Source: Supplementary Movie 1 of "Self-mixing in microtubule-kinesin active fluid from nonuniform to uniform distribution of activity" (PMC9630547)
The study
The authors work with a cell-free fluid of stabilised bovine brain microtubules, bundled by polyethylene glycol, and dimerised Drosophila kinesin motors, which use ATP to slide microtubules past each other. They control where ATP is available at the start and study how fluids with an uneven supply mix.

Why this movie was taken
It is the basic one-sided experiment. The ATP is caged, so motors cannot use it until UV light irreversibly removes the blocking group. A mask lets UV reach only one side of a rectangular flow cell (20 × 4 × 0.1 mm); in the paper's figure this is the left. Cyan: microtubules, a fraction labelled with Alexa 647. Red dots: fluorescent tracers suspended in the solvent, used to measure flow. Single panel, a wide strip that looks joined from adjacent fields; only part of the UV-exposed side is imaged. The clock is hour:minute:second and runs from 00:00:00 to about 12:07:39. Scale bar 1 mm. The moment of UV exposure and the caged ATP concentration are not stated for this movie.

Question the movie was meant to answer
How do the microtubule network and the tracers behave over time in the UV-exposed and unexposed regions, and at the boundary between them?

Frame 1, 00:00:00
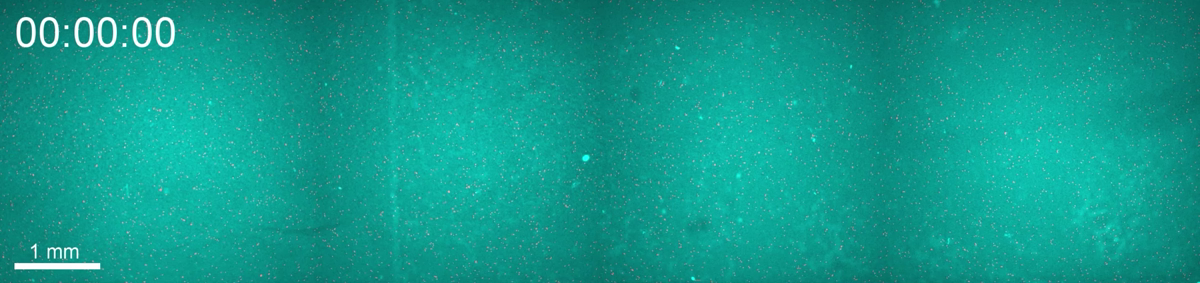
This cell-free fluid turns chemical energy into flow. Polyethylene glycol pushes stabilised microtubules together into bundles by depletion, and paired kinesins bridge neighbouring filaments. With ATP, each motor steps toward its microtubule's plus end, so oppositely oriented filaments slide apart. In related active fluids, the bundles then extend, buckle, break and rejoin, dragging solvent with them [PMC10165807]. As ATP falls, kinesin acts more as a crosslinker than as a driver, so the unfuelled network should behave like a quiescent elastic solid [PMC10165807].

Uncaging ATP on one side puts fuelled fluid against chemically similar but unfuelled fluid. The experiment asks whether activity stays on the exposed side or invades the other, and whether ATP travels by diffusion, which takes hours over millimetres, or is also carried by the flows it powers.

At time zero, the microtubules form a smooth network along the strip, with scattered bright clumps, a few faint patches, and no long or buckled bundles. The broad repeating shading looks like uneven illumination of joined fields, not differences in microtubule density. A faint straight line crosses the flow cell, but texture and tracers look alike on both sides of it, so it is more likely an optical or surface mark than a boundary between fluids. The tracers are dispersed throughout, as expected in a well-mixed solvent. One frame cannot show whether motors have begun sliding filaments.

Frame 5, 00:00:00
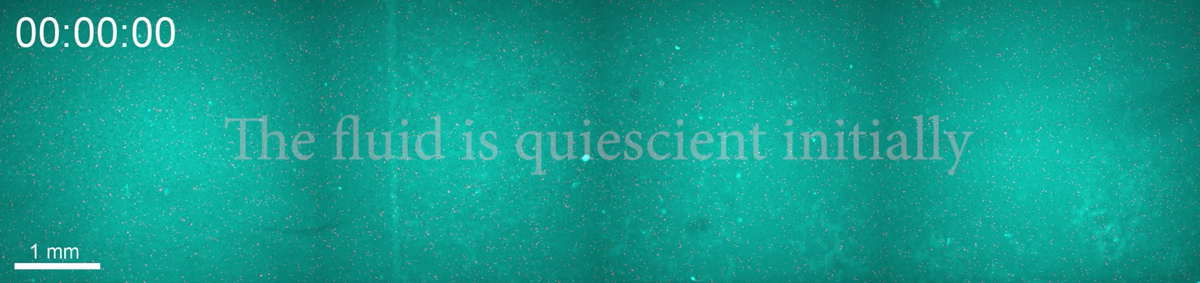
The system has not advanced: the clock still reads 00:00:00, and every tracer and microtubule clump sits exactly where it was. This is the same instant held on screen, so the unchanged positions cannot themselves demonstrate stillness. The new information is the authors' caption that the fluid starts quiescent, which helps with the question the single frame left open: by their account, the motors are not yet driving flow anywhere along the strip.

That fits kinesin having almost no usable ATP while the fuel remains caged. The motors probably stay bound as static crosslinks, holding the bundles in a network that also hinders solvent movement. It makes a useful baseline, because motion that later appears on one side can be credited to released ATP rather than to leftover fuel or drift. Whether the UV pulse has already been given is not shown.

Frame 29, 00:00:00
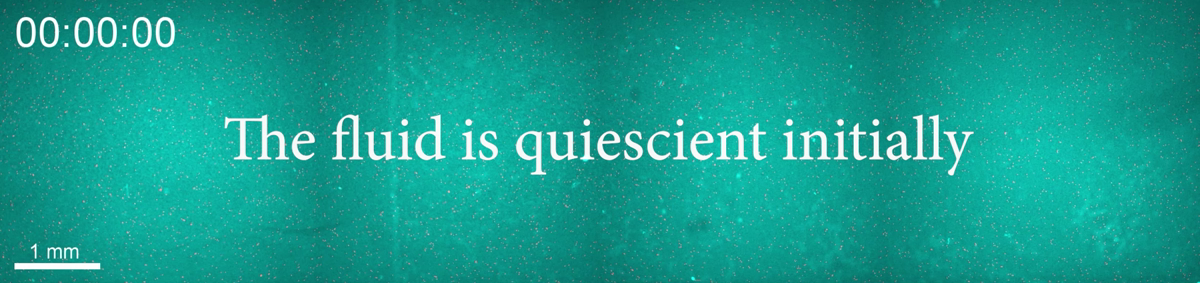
The active fluid has not advanced: the clock still reads 00:00:00, and the microtubule clumps and tracers keep exactly the same positions because this is the same recorded instant held on screen. The pause therefore adds no evidence about whether kinesins are sliding filaments or how stiff the network is. Even passive tracers in a resting gel would normally jitter a little, so their perfect stillness is not a measurement of quiescence, which still rests on the authors' statement. The first real test will come when the clock runs and tracer movement on the UV-exposed side can be compared with that on the unexposed side.

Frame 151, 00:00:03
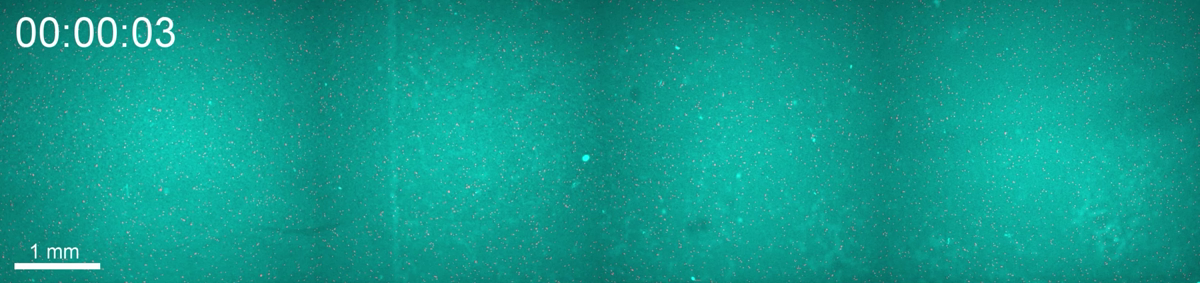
The network shows no detectable response in these first three seconds. The microtubule clumps keep their positions, the tracers show no coherent displacement on either side, and no bundles have become visible. The bright clump mid-strip was hidden behind the caption, so it is not newly formed.

This is the first short test of quiescence from the movie itself. Tracers typically stay within about 0.7 µm, the limit of what can be resolved, which caps any flow at roughly 0.3 µm/s. The few micrometres per second typical of related kinesin-driven fluids should therefore have been noticed. The UV-exposed and unexposed parts are equally still, so there is no sign yet that either side has fuel. Kinesins are probably holding bundles as crosslinks for lack of ATP, although sliding slower than this limit cannot be excluded in so short a time.

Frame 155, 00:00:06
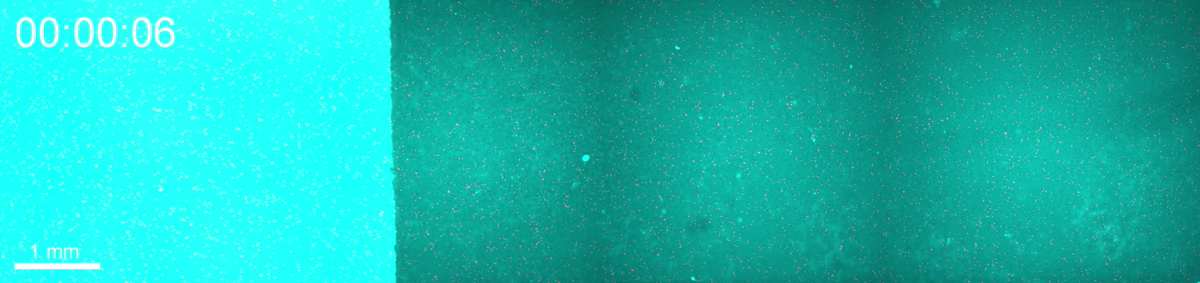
The UV-exposed part of the fluid is now receiving the light that frees its ATP. The microtubule channel abruptly saturates up to a nearly straight edge across the flow cell, as expected at the mask, while the other side is unchanged. This is light flooding the detector, or the authors' display of it, not microtubules accumulating: no network could gain mass that fast with so sharp an edge.

Uncaging is a local chemical switch. In other work, common caged ATP compounds release ATP within tens of milliseconds of absorbing light, so kinesins here can probably begin stepping almost at once, while those behind the mask stay locked as crosslinks. The tracers still hold their arrangement on both sides, so no flow is visible yet; saturation hides any bundle changes in the exposed network. The preceding seconds were therefore most likely a pre-exposure baseline.

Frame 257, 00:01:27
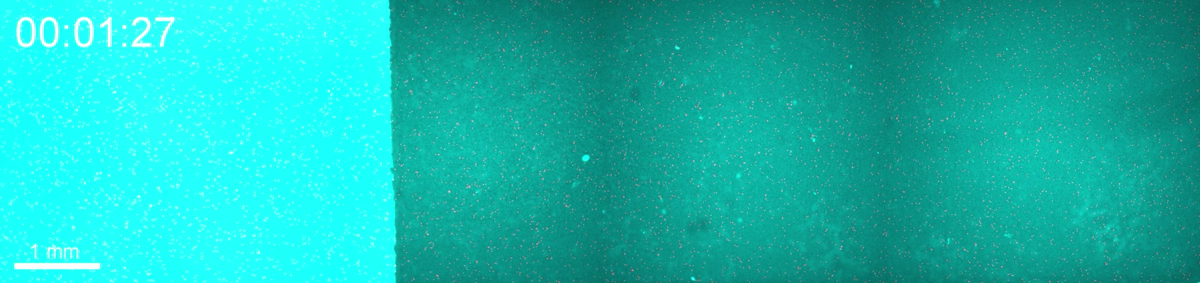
The exposed fluid has come alive while still under UV. Its tracers, still visible against the saturated background, are motionless in the first seconds of light. They begin to creep at about 0.3 µm/s by 0:18-0:24, reach about 1.7 µm/s by 0:42-0:48, and now move at about 2.4 µm/s, having lost their starting arrangement completely. Kinesins are probably sliding bundles apart and dragging solvent. A lag and ramp of tens of seconds is far slower than the chemistry of a single caged molecule, which fits ATP building up with accumulated light dose, though the gel may also take time to yield.

Most of the masked network stays still. From about half a millimetre behind the mask edge onward, tracers keep their arrangement to within about 12 µm over 81 seconds, so net drift is below about 0.2 µm/s, as expected of kinesins held as crosslinks without ATP.

The first few hundred micrometres behind the edge are different: tracers there have shifted by tens of micrometres. Freed ATP could have diffused that far, but pulling by the active side or stray light could also move them.

The bright edge stays straight and fixed because it marks the illuminated area, not an ATP front.

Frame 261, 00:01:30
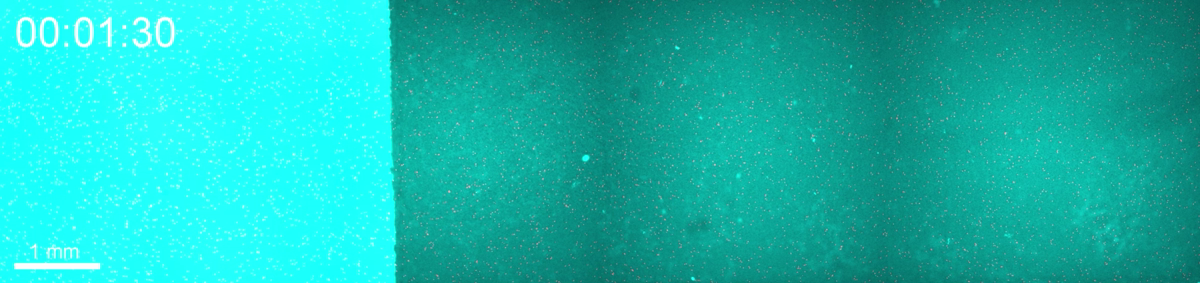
The contrast between fuelled and unfuelled fluid holds over these three seconds. On the exposed side, tracers move about 7 µm, roughly 2.4 µm/s, with the fastest tenth above 4.5 µm/s, so kinesin-driven flow continues while uncaging is probably still under way. Saturation hides the bundles there, but not the solvent they drag.

In the masked region, beyond a few hundred micrometres from the edge, tracers keep the same arrangement to within the resolvable limit, about 0.2 µm/s. This fits kinesins still acting as crosslinks there for lack of ATP. Just behind the edge, tracers move more slowly than on the exposed side, so the active fluid already disturbs, or has begun to fuel, a narrow rim of masked gel.

The far masked region contains faint, strand-like microtubule patches a few hundred micrometres long, probably bundles or aggregates formed before exposure. They show no bending or extension.

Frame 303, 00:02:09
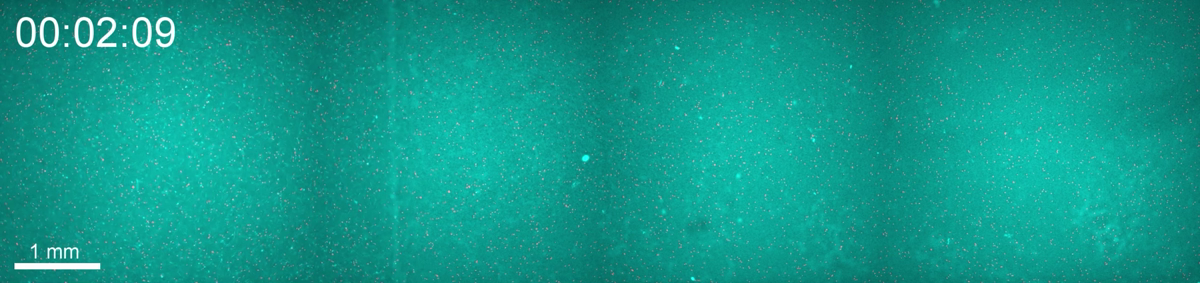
The exposed fluid stays active as the light goes off. Tracers within the area that received UV keep moving at a typical 2-2.5 µm/s, with the fastest tenth near 5 µm/s, and show no further acceleration since 1:27. The motors there may be close to their top speed, though a balance between drive and drag could also cap it. The moving network drags the solvent along, while tracers well behind the mask keep their places.

The glow vanishes between 2:03 and 2:09, confirming that it was light and not microtubule gain. Exposure has probably ended, so the supply of free ATP is now set. The uncovered network contains short, bright streaks, probably small bundles, but no large-scale buckling is evident.

The rim of moving fluid just behind the mask edge has caught up: by about two minutes tracers in its first 0.3 mm move as fast as those on the exposed side, while those beyond 0.6 mm remain still. Activity is therefore already crossing into gel that was shielded. The thin microtubule-bright line at the former mask edge matches the one seen before exposure in place and strength, so it is probably an optical or surface mark rather than network compacted by flow.

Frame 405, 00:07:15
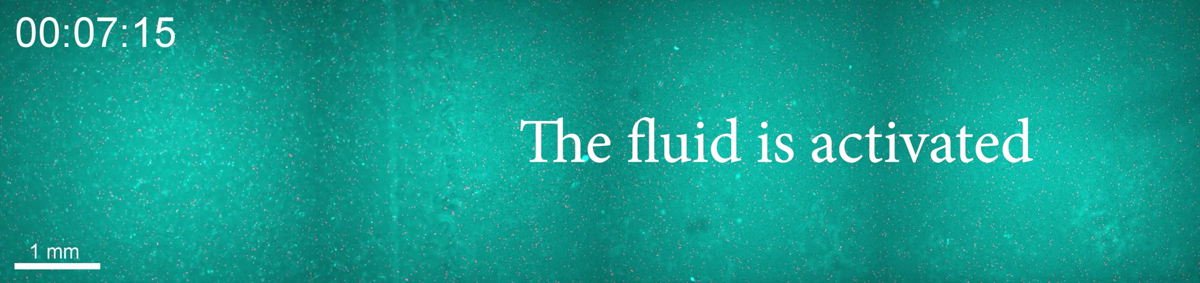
The exposed fluid stays active, and its motion is spreading into the masked network. On the UV side, tracers and small microtubule streaks keep moving at about 2 µm/s, as expected if ATP-fed kinesins continually slide bundles apart and drag solvent. Behind the former mask edge, tracers 0.3-0.6 mm away go from nearly still at 2-3 minutes to about 1.2 µm/s near 5 minutes and 2.5 µm/s now, matching the exposed side. The network there turns mottled, faintly at first and clearly from about five minutes, with dark gaps reaching about 0.8 mm past the edge. Kinesins there have probably received ATP, so static crosslinks become stepping motors and the gel yields. Diffusion could carry ATP roughly this far in several minutes, but pulling by the active side or stray UV could contribute.

From about 1.6 mm behind the edge, tracers keep their places to within about 12 µm over five minutes, putting net drift below about 0.05 µm/s.

The line at the mask edge neither moves nor fades, even though fluid now flows across it, which further suggests an optical or surface mark.

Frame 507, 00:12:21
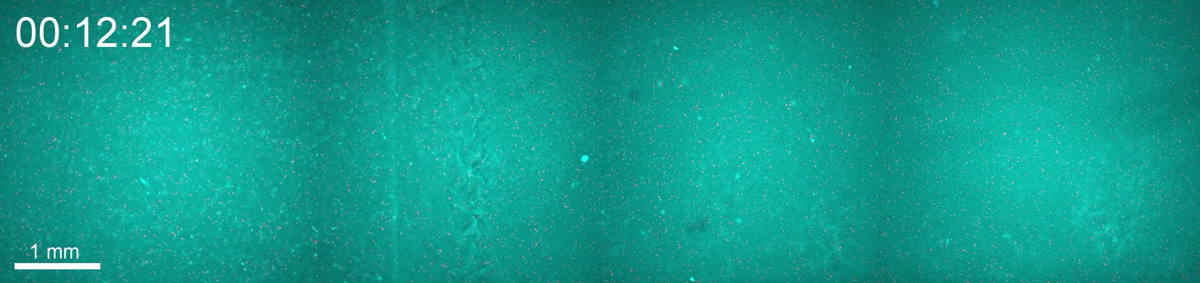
The active zone is advancing into the masked network, and the material at its leading side is breaking up. The scattered dark gaps behind the former mask edge develop into a band of folds and cracks running across much of the flow cell. Its centre creeps from about 0.6-0.7 mm to roughly 0.9 mm past the edge, about 1 µm/s or less. Kinesins there have probably just received enough ATP to step, so extending bundles buckle and tear against the still-crosslinked gel ahead, though pushing by the active fluid may contribute. This pace fits the dilute leading part of a diffusing ATP profile, but does not exclude transport by flow.

Behind the band, tracers already move at about 2.5 µm/s, as fast as on the UV-exposed side, although ATP there has probably not levelled. Sliding speed saturates with ATP, which could explain this.

From about 1.7 mm onward, the smaller strands and tracers remain in register for five minutes, so the crosslinked gel transmits little displacement that far.

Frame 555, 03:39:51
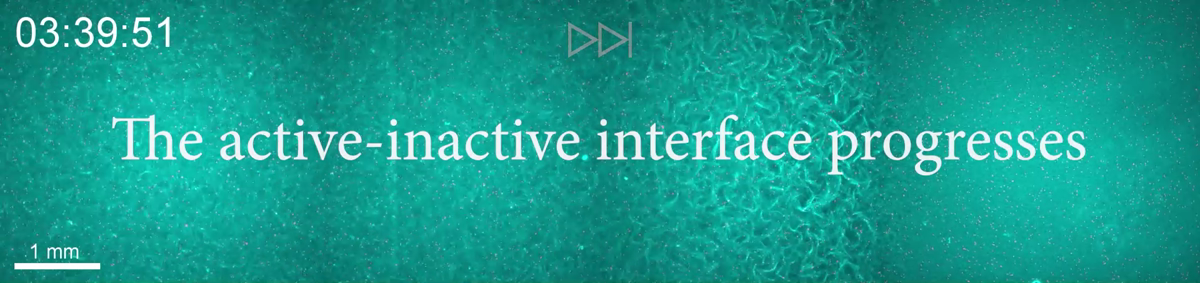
The active zone has invaded about 4.5 mm more of the masked gel, and it is slowing. Its leading edge lies about 1.1 mm past the mask edge at 12 minutes, 2 mm at 33, 4 mm at 1:47 and 5.7 mm now; its pace drops from about 0.8 to 0.2 µm/s. Distance grows roughly as the square root of time, as expected if diffusing ATP unlocks crosslinking kinesins at a low threshold. Flow could still speed this transport without changing that law much.

The bent, bright bundles form a travelling band that widens from about 0.9 to over 2 mm, while the network behind becomes finer. Probably the band follows the low-ATP part of a flattening gradient, where slow sliding and many bound motors favour coarse buckling; more ATP then breaks the bundles up. Beyond it, the gel stays smooth.

The large clump stays put after the front passes, so it is probably stuck to the surface and says nothing about whether the gel around it is moving.

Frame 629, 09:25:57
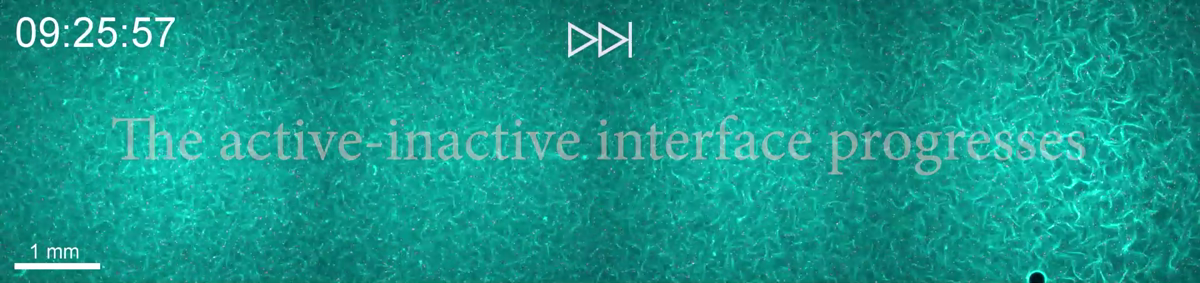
The active zone has consumed nearly all the imaged gel, while the fluid behind it is becoming more uniform in structure. The leading edge moves from 5.7 mm past the mask edge to about 7.2 mm at 5:41, 8.4 mm at 7:33 and 9.2 mm or more now, slowing to roughly 0.13 µm/s. That stays close to the earlier square-root law, so diffusing ATP still probably sets the pace. The gel ahead remains smooth until the edge arrives, as expected if kinesins stay locked until a low ATP threshold is crossed. The coarse, bent bundles now span about 3 mm, matching a shallower gradient.

Farther back, including the UV-exposed region, a fine haze gives way to short, curved bundles. The cause is open. Gradual depletion-driven bundling as the network ages is one candidate. Loss of ATP is another, but simple diffusion should still leave well over half of the released ATP a couple of millimetres inside the exposed side, and related fluids can regenerate spent ATP [PMC10165807]. Views here are about nine minutes apart, too sparse to tell whether sliding has slowed.

The round dark spot with a bright rim growing at the channel wall near the far end is probably an air bubble, not a hole torn by the motors.

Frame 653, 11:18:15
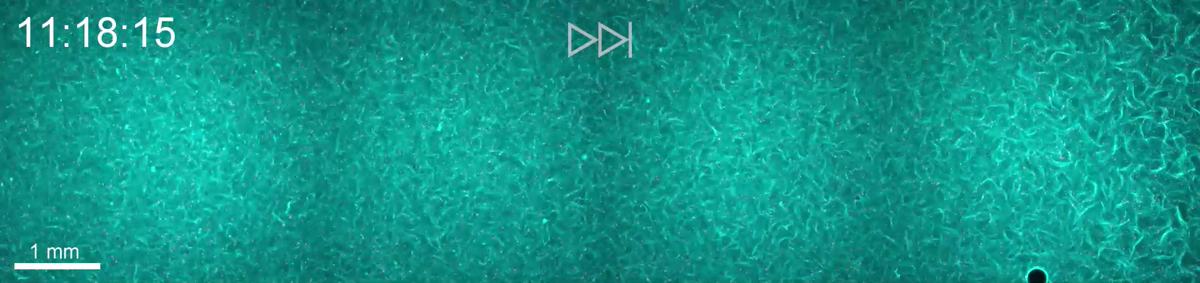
The whole imaged strip is now active, and the fluid is evening out behind the front. No smooth, locked gel remains in view, so the leading edge has probably passed beyond the imaged area and its pace can no longer be measured. The coarse, bent bundles persist at the far end, but their trailing side retreats gradually by roughly 1 mm in under two hours, leaving shorter, finer bundles. This fits ATP still rising there, so that kinesins slide and break long bundles faster, though ageing of the network could contribute.

Far-end bundles adopt entirely new arrangements between moments about 19 minutes apart, so the network keeps remodelling and has not re-gelled; this spacing is too long to give a sliding speed.

The UV-exposed side keeps its short bundles with little further change. Whatever turned its haze into bundles has therefore largely run its course, while the far end is still adjusting to its newer fuel.

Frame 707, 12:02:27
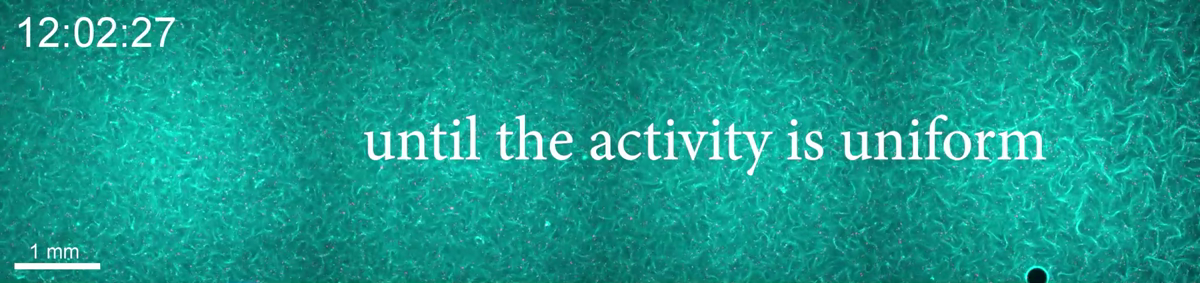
The far bundles are becoming more like the rest in structure, but they still move much more slowly. Over these 44 minutes the long, bent bundles at the far end become shorter and finer and give way to a network closer to that behind it, as expected if ATP there keeps rising and kinesins slide and break bundles faster.

Mid-strip bundles take up almost unrecognisable arrangements within 24-30 seconds, while the surface-stuck clump stays put, so the network is still being driven. Over the same time the far-end bundles keep most of their pattern. Tracers agree: they move at about 1.6 µm/s on the UV-exposed side, 1.2 µm/s at 3-5 mm past the old mask edge, 0.7 µm/s at 5-7 mm and only 0.3 µm/s in the last millimetre in view.

"Uniform" is the authors' description of activity; within the imaged strip, speeds still fall about fivefold from one end to the other. Kinesin stepping saturates with ATP, so the graded speed suggests that ATP at the far end is still well below saturation, although a difference in network stiffness could add to it. Diffusion alone would probably take days to level ATP over the 20 mm cell.

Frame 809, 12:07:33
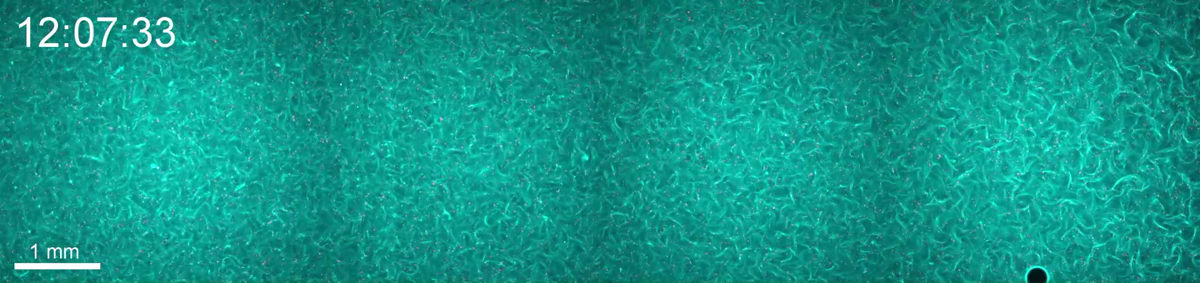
The fluid is now close to a steady state: individual bundles keep remodelling while the pattern as a whole barely changes. Bundles on the UV-exposed side lose nearly all of their arrangement within about half a minute. Near the far end, the long, curved bundles bend and extend gradually: many are still recognisable after about 50 seconds and most are rearranged only after about two minutes. Kinesins there are still sliding filaments, but slowly. Tracers show the same grading, from about 1.8 µm/s on the UV-exposed side to about 0.3 µm/s at the far end, so solvent moves with the network and slows with it.

Far-end bundles remain longer and coarser than those on the UV-exposed side, and neither structure nor speed clearly evens out over these five minutes. Diffusion would carry ATP only a few tenths of a millimetre in that time, so a millimetre-scale gradient should hardly flatten. Residual ATP differences probably maintain the contrast, though the far network's shorter history of activity could contribute. Activity has thus spread through the whole imaged strip without becoming equally fast along it.

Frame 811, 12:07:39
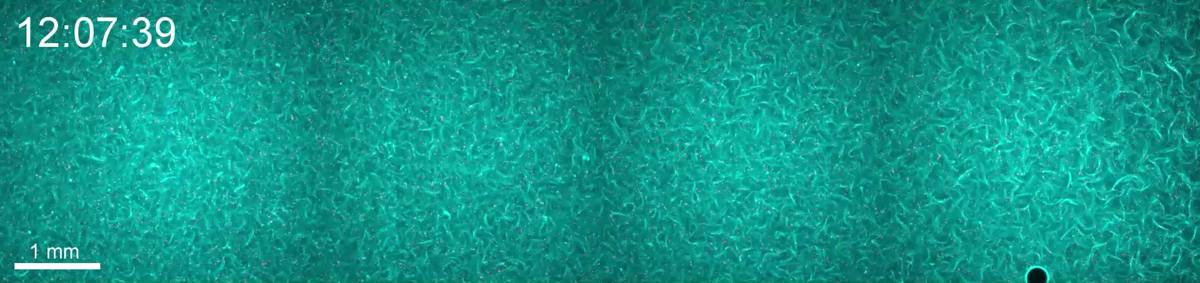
The fluid is still being driven on the UV-exposed side, twelve hours after its ATP was freed, so the motors there still have usable fuel. Over these six seconds individual bundles and tracers can be followed. Most tracers move about 10 µm, a typical 1.7 µm/s, while the fastest tenth exceed 3.5 µm/s. Because neighbours move differently while the surface-stuck clump stays put, this looks like local churning rather than drift of the whole cell. Kinesins are probably still sliding bundles apart and carrying solvent with them. That is somewhat below the 2-2.5 µm/s seen soon after exposure, a modest loss that diluted ATP, an older network or fewer working motors could each explain.

The far bundles, still longer and coarser, hardly change shape over the same interval, and tracers among them move only about 2 µm, roughly 0.3 µm/s. Activity has therefore spread along the imaged strip, but both structure and speed still differ, as expected if the far end remains short of ATP.

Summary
Polyethylene glycol bundles the microtubules and paired kinesins bridge them. Without ATP the motors probably lock the bundles into a gel; with ATP they slide filaments, so bundles extend, bend and break, dragging solvent. The network starts smooth and still at 00:00:00. UV strikes one side from about 00:00:06 until just after two minutes. Tracers there start to creep within about 15 seconds and reach roughly 2.4 µm/s by 1:27, while those well behind the mask keep their places. By 7-12 minutes the gel just past the mask edge becomes mottled, then folds and cracks. A band of long, bent bundles then travels into the masked gel, reaching about 2 mm at 33 minutes, 5.7 mm at 3:40 and over 9 mm by 9:26, with shorter bundles behind it. Its slowing fits diffusing ATP unlocking kinesins. By 11:18 no locked gel remains in view. At 12:07 the network is still being remodelled, but far-end bundles are longer and move about five times more slowly than those on the UV side.

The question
The movie answers much of it. It shows activity starting on the exposed side and a front invading the unexposed gel until the imaged strip is active (00:01:27, 00:07:15, 09:25:57, 12:07:39). Tracers move with the network where it is active and hold their places in the gel ahead. Activity is not uniform across the imaged strip at the end: tracers move at about 1.7 µm/s on the UV side, 0.7-0.8 µm/s at 5-7 mm past the mask edge and 0.3 µm/s in the last millimetre. The authors' diffusion model (Supplementary Movie 2) likewise keeps an ATP gradient for days. The movie does not show the unimaged remainder, ATP itself, or whether flow helps carry it. In the companion dye experiment (Supplementary Movie 3), dye spreads faster in active than in inactive fluid, so flow can help behind the front; the still gel ahead leaves diffusion as the likelier route there.

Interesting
1. Bundles are longest and most bent near the advancing front, and at 12 hours the coarsest bundles are also the slowest. Low ATP may favour slow sliding with many bound motors, so bundles grow before breaking. The pattern is clear; the cause is moderately likely. Test: uniform fluids at graded ATP concentrations, measuring bundle length and speed at matched ages.

2. Front distance squared divided by time stays roughly 2,000-2,600 µm²/s after the first half hour. The authors' model curves imply an ATP diffusion coefficient near 140 µm²/s; by diffusion alone the gel would then yield at only a few tenths of a percent of the released ATP. With 300-500 µm²/s it would be about 2-7 percent. Help from flow would raise these. The scaling is fairly secure; the threshold is a guess. Test: vary released ATP and kinesin separately, and track ATP with a sensor.

3. The exposed network changes from a fine haze (00:07:15) to short, curved bundles (09:25:57), yet its tracers lose only about a quarter of their early speed by 12:07. Diffusion should leave most of the ATP there, so network ageing seems somewhat likelier than dilution. Test: compare a fully exposed cell, which cannot dilute its ATP, then release fresh ATP late.

